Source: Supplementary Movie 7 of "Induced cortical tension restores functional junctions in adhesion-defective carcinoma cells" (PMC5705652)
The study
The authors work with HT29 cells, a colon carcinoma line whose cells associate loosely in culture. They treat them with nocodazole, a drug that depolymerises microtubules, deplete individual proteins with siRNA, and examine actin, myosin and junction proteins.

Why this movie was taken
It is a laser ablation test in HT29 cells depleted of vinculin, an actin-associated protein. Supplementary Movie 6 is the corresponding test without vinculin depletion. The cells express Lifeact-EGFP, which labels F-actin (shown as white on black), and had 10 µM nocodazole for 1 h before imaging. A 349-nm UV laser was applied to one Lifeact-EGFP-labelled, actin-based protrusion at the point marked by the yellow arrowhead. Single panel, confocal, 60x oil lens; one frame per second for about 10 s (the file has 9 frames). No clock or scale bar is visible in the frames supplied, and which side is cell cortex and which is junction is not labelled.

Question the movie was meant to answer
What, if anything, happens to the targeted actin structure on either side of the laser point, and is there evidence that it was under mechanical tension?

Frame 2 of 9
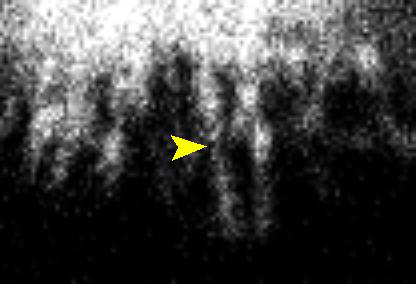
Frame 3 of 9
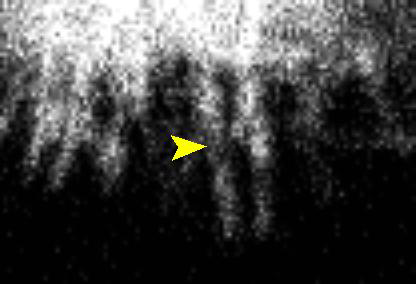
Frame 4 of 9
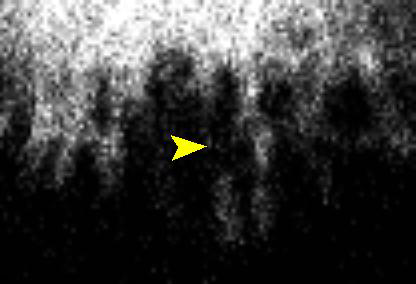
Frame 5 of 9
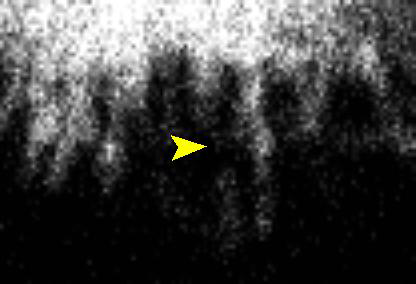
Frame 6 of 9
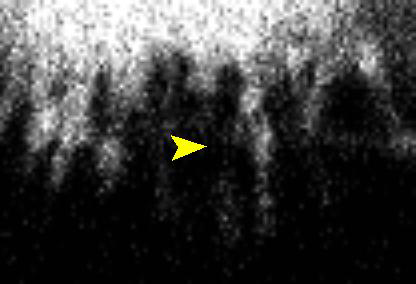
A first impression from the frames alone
Break opens mainly toward the actin-rich mass: the thick near stretch disappears, the thinner distal piece stays. Seen: the target is continuous in frames 1-3. In frame 4 most of its brighter near stretch is gone back almost to the mass, while a fainter distal piece remains with its tip in place. If a symmetric spot merely destroyed filaments, the thicker side should not lose more. Inference: the mass side was under pull and retracted despite vinculin depletion, while the distal end was either little loaded or held by adhesion or drag. The asymmetry is also noted for the vinculin-containing test, so vinculin does not seem necessary for mass-side tension. One cut cannot show equal tension.

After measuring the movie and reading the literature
Cut actin strand gapes mostly toward cell body
In the one vinculin-poor strand filmed being cut, the gap opened somewhat more toward the cell body, a pattern the authors already plotted for 25 cuts, but light was also lost around the laser point on uncut strands, so not all of the gap need be a tensed strand springing back.

With microtubules removed, these colon cancer cells pull on their contacts through actin strands running from the contractile cortex to the junction. The movie asks whether such a strand is still under tension when vinculin is depleted. The deciding controls, cutting fixed or myosin-inhibited cells and measuring the laser spot, are not available, so tension as the cause remains inferred.

What is seen, in one cut: the strand is continuous in frames 1-3 and broken in frame 4. From the arrow the gap reaches 40-58 pixels toward the bright mass and 27-35 away, so 57-65% on the mass side, in four of five edge definitions; the lowest threshold fails. The paper labels the mass as cortex. Drift and general dimming are too small to explain it, and the uncut neighbour never shows a gap.

Two parts of the first description need correction. The distal piece fades by about a third at once and by more than half later. Its centre also moves 2-8 pixels away from the cut in all six later frames, without a consistent shift in the neighbour. This is near the resolution limit, and fading could contribute.

The tension reading is plausible. Damage centred exactly at the arrow would lengthen the junction side instead, so the first reader's argument holds against that case. Damage centred about 20 pixels nearer the cortex would imitate the result. Loss on surrounding structures, with the target left out, centres near the arrow, but its uncertainty, rows 125-160, includes such an offset. The uncut neighbour loses about 40% of its near-stretch signal and partly recovers, and no actin gain is seen at the cortical stub, though saturation could hide one. I favour recoil enlarged by a laser halo, at about 65%. Stress-fibre work fits the destroyed length separately.

Unequal retraction does not by itself mean a stronger cortical pull, because both sides of a cut carry equal tension just beforehand (established mechanics).

Movie 6, with vinculin, repeats the break, but its asymmetry depends on the threshold: five of nine measurements favour the cortex. The better evidence is the authors' own: 45 control and 25 depleted cuts, called similar. By my reading of the bars, 17 of 25 depleted cuts favour the cortex and eight do not; the sign test is not significant, the rank test is, and no difference from control is detected.

The finding is therefore already in the paper. Radial actin bundles without vinculin recruitment were also known in endothelium. What is added is a caution about laser damage.

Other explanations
1. Off-centre laser damage or bleaching footprint alone: about 27%. For: null footprints centred 20 px cortexward reproduce the gap (46/26 and 52/31 against measured 40/30 and 46/33); a fit including the target centres at y=138 in frame 4; off-axis bootstrap range reaches 125. Against: off-axis-only centre is 142-148; later target-inclusive fits centre at 154-156; outward distal shift; pooled lean of published cuts. Four of five off-axis pixels lie above the arrow, so this test is weak.
2. Symmetric footprint exactly at the arrow without recoil: about 3%; wrong direction in the null.
3. Global dimming or focus change alone: about 2%; remote bundles lose 4-16% in frame 4, the target near stretch about 77%.
4. Distal end little loaded or firmly held (first reader): not excluded (the shift is small), but the fading and outward shift speak against a wholly static piece.
About 3% is left for other causes.

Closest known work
PMC5705652 (source, opened): nearest; same cut, same direction, same conclusion about vinculin. Left over: only the collateral dimming, distal fading and small outward shift, in one strand. PMC4661603 (opened): radial actin bundles at endothelial junctions form without vinculin recruitment; alpha-catenin mutant in other cells, no cut in the passages read. PMC4559901 (opened): laser-cut stress fibres, with destroyed length D_a fitted separately from retraction; the correction not described here; not junctional. PMC8729784 (abstract only): alpha-catenin stabilises vascular junctions independently of vinculin.

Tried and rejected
Drift, global dimming and arrow-centred symmetric damage rejected as sole causes. Cortexward offset of the footprint: suggested by the target-inclusive frame 4 fit (y=138) but not supported by the off-axis-only fit (y=142-148, bootstrap 125-160), so left open. Clean repeat in Movie 6: withdrawn, since 4 of 9 edge measurements go the other way. Movie 6 also shows off-axis loss (0.2-0.5 within about 12-25 px in places). Positive and negative checks: the gap detector finds the break in Movie 6 and none in the uncut neighbour. Thresholds 30/40 run off the fading distal piece after frame 4. Pile-up test blunted by display saturation. In Movie 6 the distal centroid also drifts outward (about 180.6 to 182-186), without a neighbour control.

